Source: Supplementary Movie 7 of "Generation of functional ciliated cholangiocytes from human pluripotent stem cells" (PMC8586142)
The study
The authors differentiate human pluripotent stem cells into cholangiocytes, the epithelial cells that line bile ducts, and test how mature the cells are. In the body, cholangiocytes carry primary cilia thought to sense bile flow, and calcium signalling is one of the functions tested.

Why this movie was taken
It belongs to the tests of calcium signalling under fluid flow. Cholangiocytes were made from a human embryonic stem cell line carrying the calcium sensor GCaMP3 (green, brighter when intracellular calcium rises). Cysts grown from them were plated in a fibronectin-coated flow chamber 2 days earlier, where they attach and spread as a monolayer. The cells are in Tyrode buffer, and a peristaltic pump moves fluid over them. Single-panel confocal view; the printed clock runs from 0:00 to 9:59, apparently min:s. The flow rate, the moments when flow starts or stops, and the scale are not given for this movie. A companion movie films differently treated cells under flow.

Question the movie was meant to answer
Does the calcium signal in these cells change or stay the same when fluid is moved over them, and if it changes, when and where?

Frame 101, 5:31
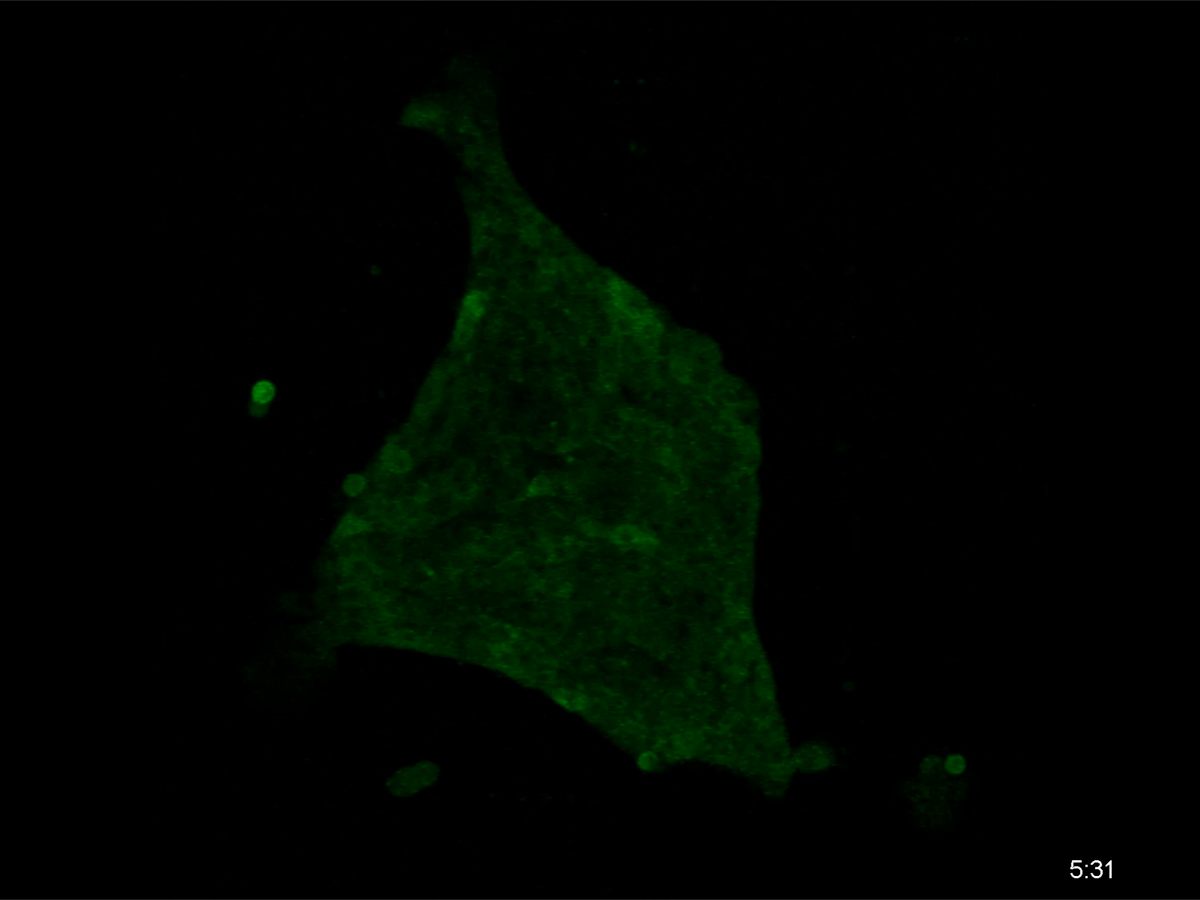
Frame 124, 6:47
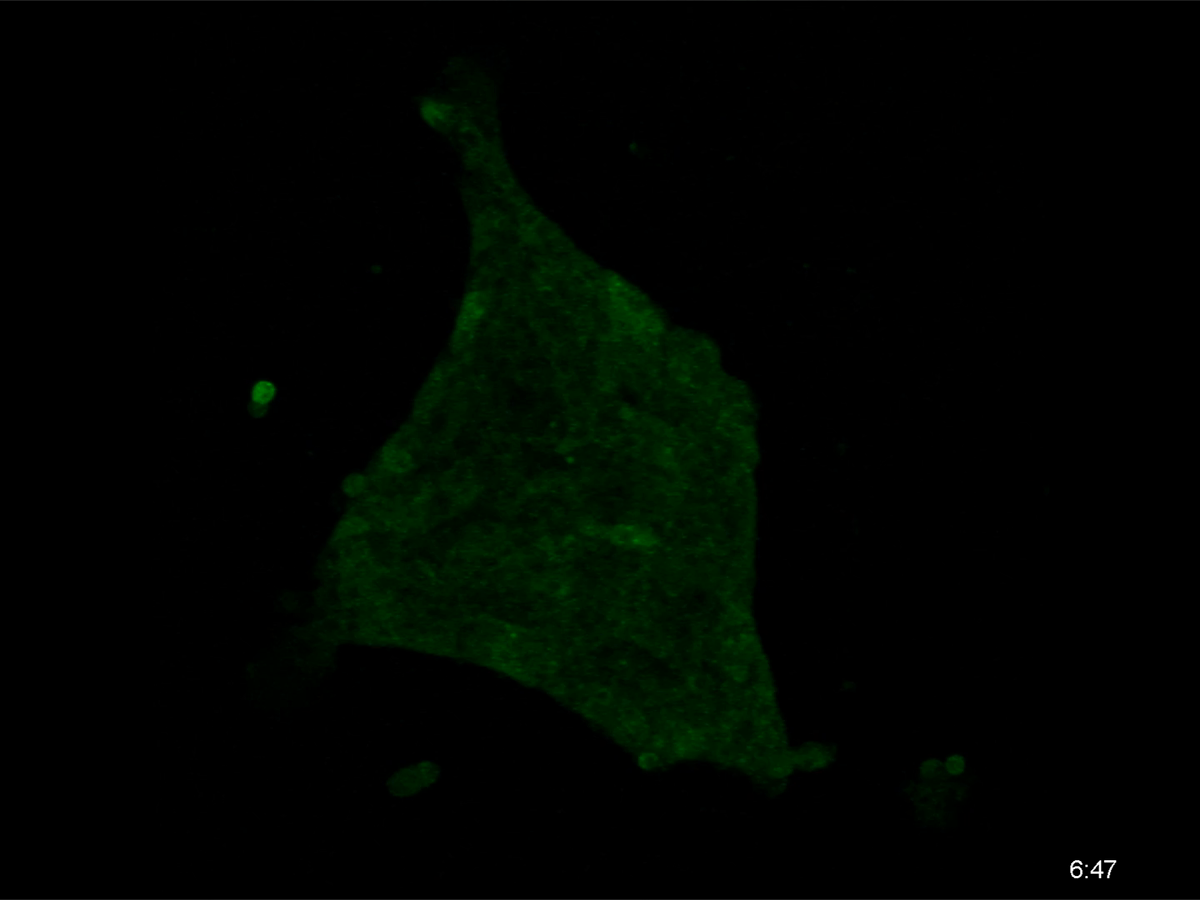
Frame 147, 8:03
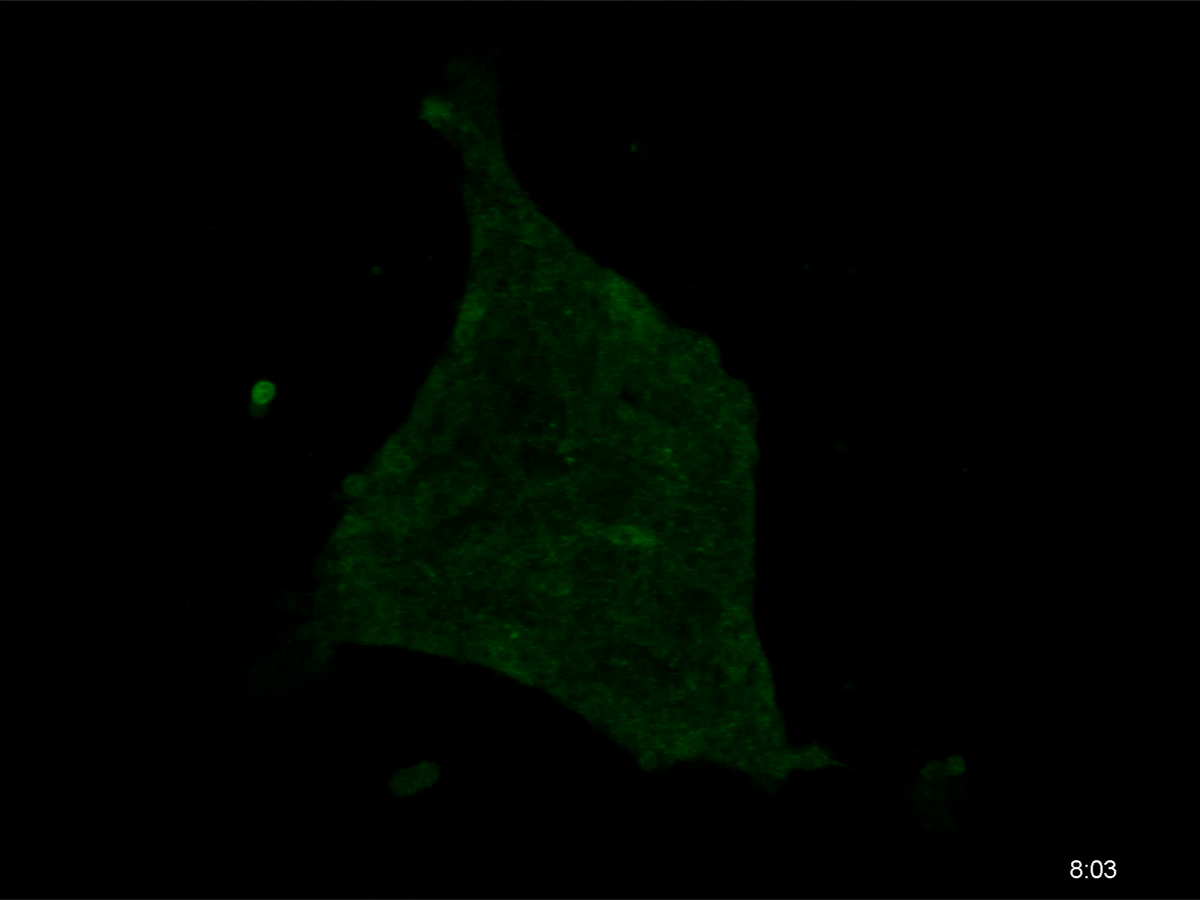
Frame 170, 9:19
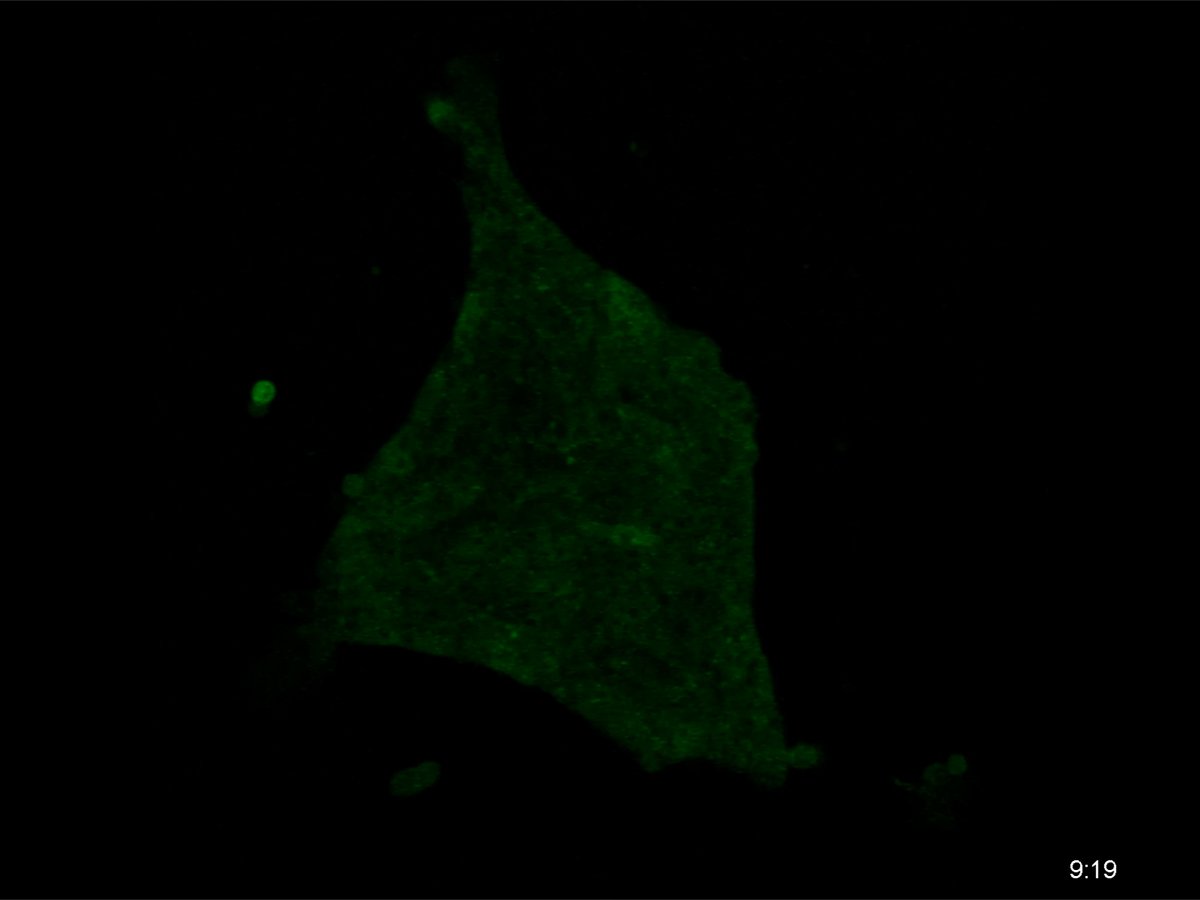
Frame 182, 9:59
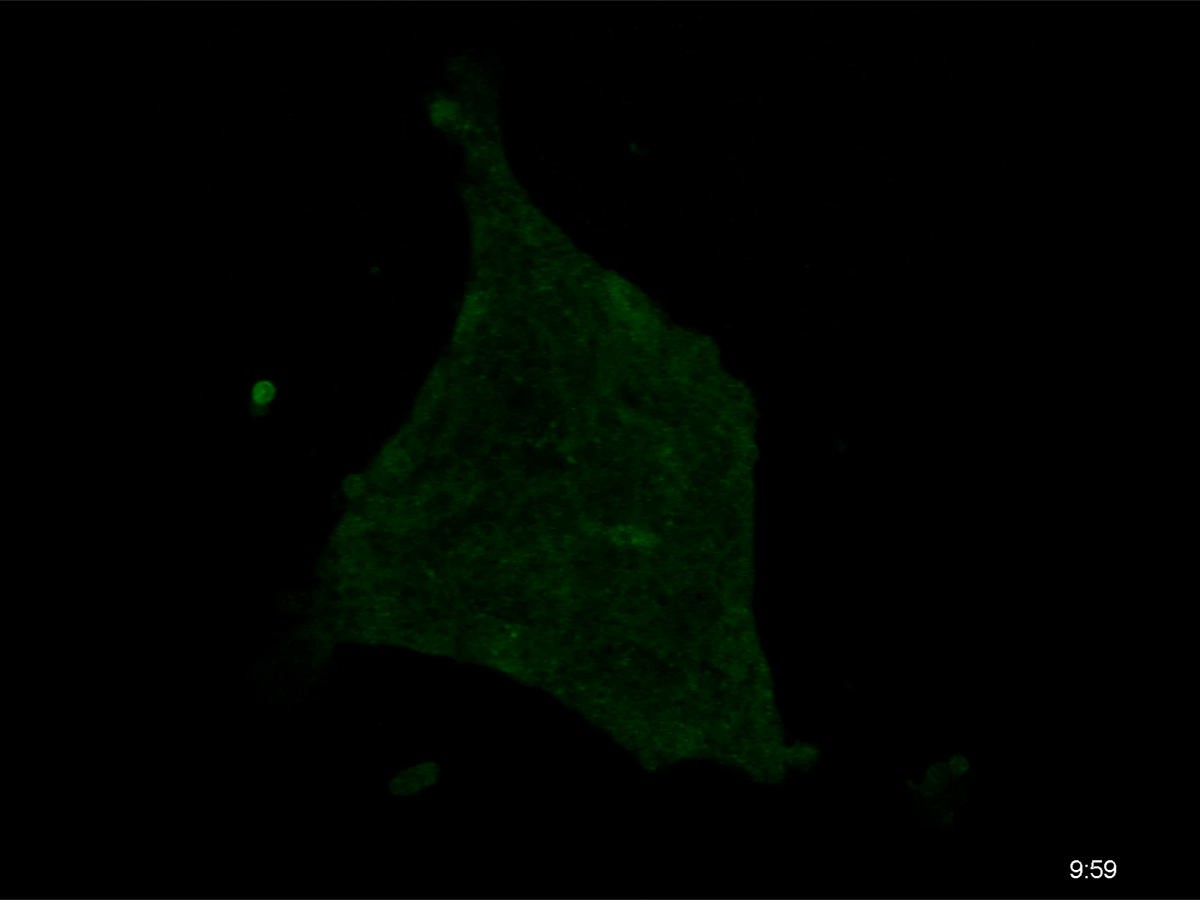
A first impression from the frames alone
Calcium rises in a tethered cell just before its thread parts and the cell shortens. Seen: the cell flickers at 8:10, rises again by 8:36 while the thread still holds, peaks at about 8:43 to 8:49 as the thread is found parted, then fades and shortens to a knob. The remnant draws back, so the thread carried tension. Inference: tension may open stretch-activated channels, or calcium may drive myosin contraction that breaks the tether. Shortening concentrates cytoplasm and could add to the brightness, and sampling about every 3 s limits the order of events.

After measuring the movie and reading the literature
Calcium rises at thread's root before it snaps
In one cultured bile-duct cell joined to detached neighbours by a thin thread, calcium rose twice, each time starting at the end where the thread is attached, and the second rise was already large before the thread was seen to break near that cell.

What caused the signal cannot be tested here: there is one cell, one break, no force measurement and no blocker. What follows is what is seen, then what is inferred.

One cell sticks out from the lower right corner of the colony and is joined by a thin straight thread to a few detached cells. Late in the film, long after the colony-wide flow response has faded, it lights up twice. The first rise reaches 1.5 times baseline at frame 149 and partly decays with the thread intact. The second climbs from frame 156 and is 1.7 times baseline at 158, the last frame with a continuous thread. A gap shows beside the cell at 159 and is plain at 160. The first reader's order, calcium before break, therefore holds, with a lead of about 10-13 s. The thread is faint, so the break frame is good only to a frame or so.

The rise is not a shape effect: area and tip hold steady while summed light doubles, and shortening comes afterwards.

The signal also has a direction that the first reader did not note. In 2 of 2 rises it starts at the thread's root. At 149 the root gains 12.6 SD and mid-cell 1.2 SD; in the second, half-peak comes at 157 at the root and 160 mid-cell. Much of the spread to mid-cell happens at or after the break. The detached group stays dark.

Afterwards the remnant draws back and the far round cell moves away, about 1.6 px beyond its earlier drift, but mostly later than 164. This supports tension weakly, since flow drag or slow movement could add to it.

I infer that load at the root sets off the calcium. Several findings count against confidence. Three other sheet cells flash alone, one at frame 149 and one starting as a spot. Such onsets are rare, about 0.005 per edge tile in a comparable window, but I was shown this case because it looked striking. The first rise did not end in a break. A second retracting protrusion, the horn, shows no such transient, so 1 of 2 retractions has it. A leak at a failing root would look similar. Calcium-driven contraction has no visible shortening before the break.

The paper averages the whole colony and does not mention the event. The nearest work shows pulled beads evoking local calcium in keratinocytes; traction-evoked flickers and calcium-assisted rear detachment are also known. What may be new is the root-first rise ahead of a natural thread's rupture, seen once. Faster imaging with a reference dye, and pulling threads with channels blocked, would decide.

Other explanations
1. Ordinary single-cell transient near the break by chance (about 20%). FOR: three other sheet-cell events in frames 61-182 (74-90, 78-84, 149-153), one of which also began as a spot; this cell is prone to fire, having done so twice; the case was picked after seeing it. AGAINST: an edge tile has an onset in a comparable 10-frame window with probability about 0.005 (102 edge tiles, this cell excluded). That figure ignores selection.
2. Small leak or tearing at a failing root lets calcium in (about 15%). FOR: root-first, root dims before the gap. AGAINST: first rise decays with the thread intact.
3. Calcium drives contraction that pulls the thread apart (about 15%). FOR: order. AGAINST: no measurable shortening before 160.
4. Brightness from shortening or focus (below 5%). AGAINST: sum doubles at constant area. Contrast: the upper-left horn brightened 20.7 to 25.3 as area fell 1316 to 979, summed signal nearly unchanged, and retracted about 30 px without such a transient. So 1 of 2 retracting protrusions had the transient: retraction does not require it.

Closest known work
Nearest: PMC12118625 (opened). Pulling E-cadherin-coated beads on keratinocytes gives weak PIEZO1-dependent local calcium flickers, blocked by GsMTx4. Same: pull at a small attachment, local rise. Differs: applied bead force, no natural thread, no break. Left as new: a root-first rise in an untouched cell, ahead of rupture of its own thread.
PMC6685976 (opened): myosin II traction evokes local Piezo1 flickers near force-bearing adhesions. Differs: submicron events, no rupture.
PMC4421034 (opened): review; calcium influx at the back of migrating cells facilitates retraction and detachment, and membrane tension may open stretch-activated TRP channels. Differs: substrate adhesion, not a thread.
PMC9730121 (opened for four terms only): abscission bridges under tension; no passage on calcium or Piezo returned.
PMC5823655 (opening only): tension-driven abscission; no calcium in what I saw.

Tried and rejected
Drift, saturation, adjacent duplicate frames and brightening by shortening do not explain the rise. Particle strike: off-cell bright pixels are near absent in 146-150 and none was seen at the thread in 158-159. Calcium passing along the thread to or from the detached group: the group did not brighten. Horn retraction as a second example: does not show the pattern. Unsettled: flow direction, exact break frame, thread identity (retraction fibre, nanotube or division bridge). Movies 1-5 not opened.

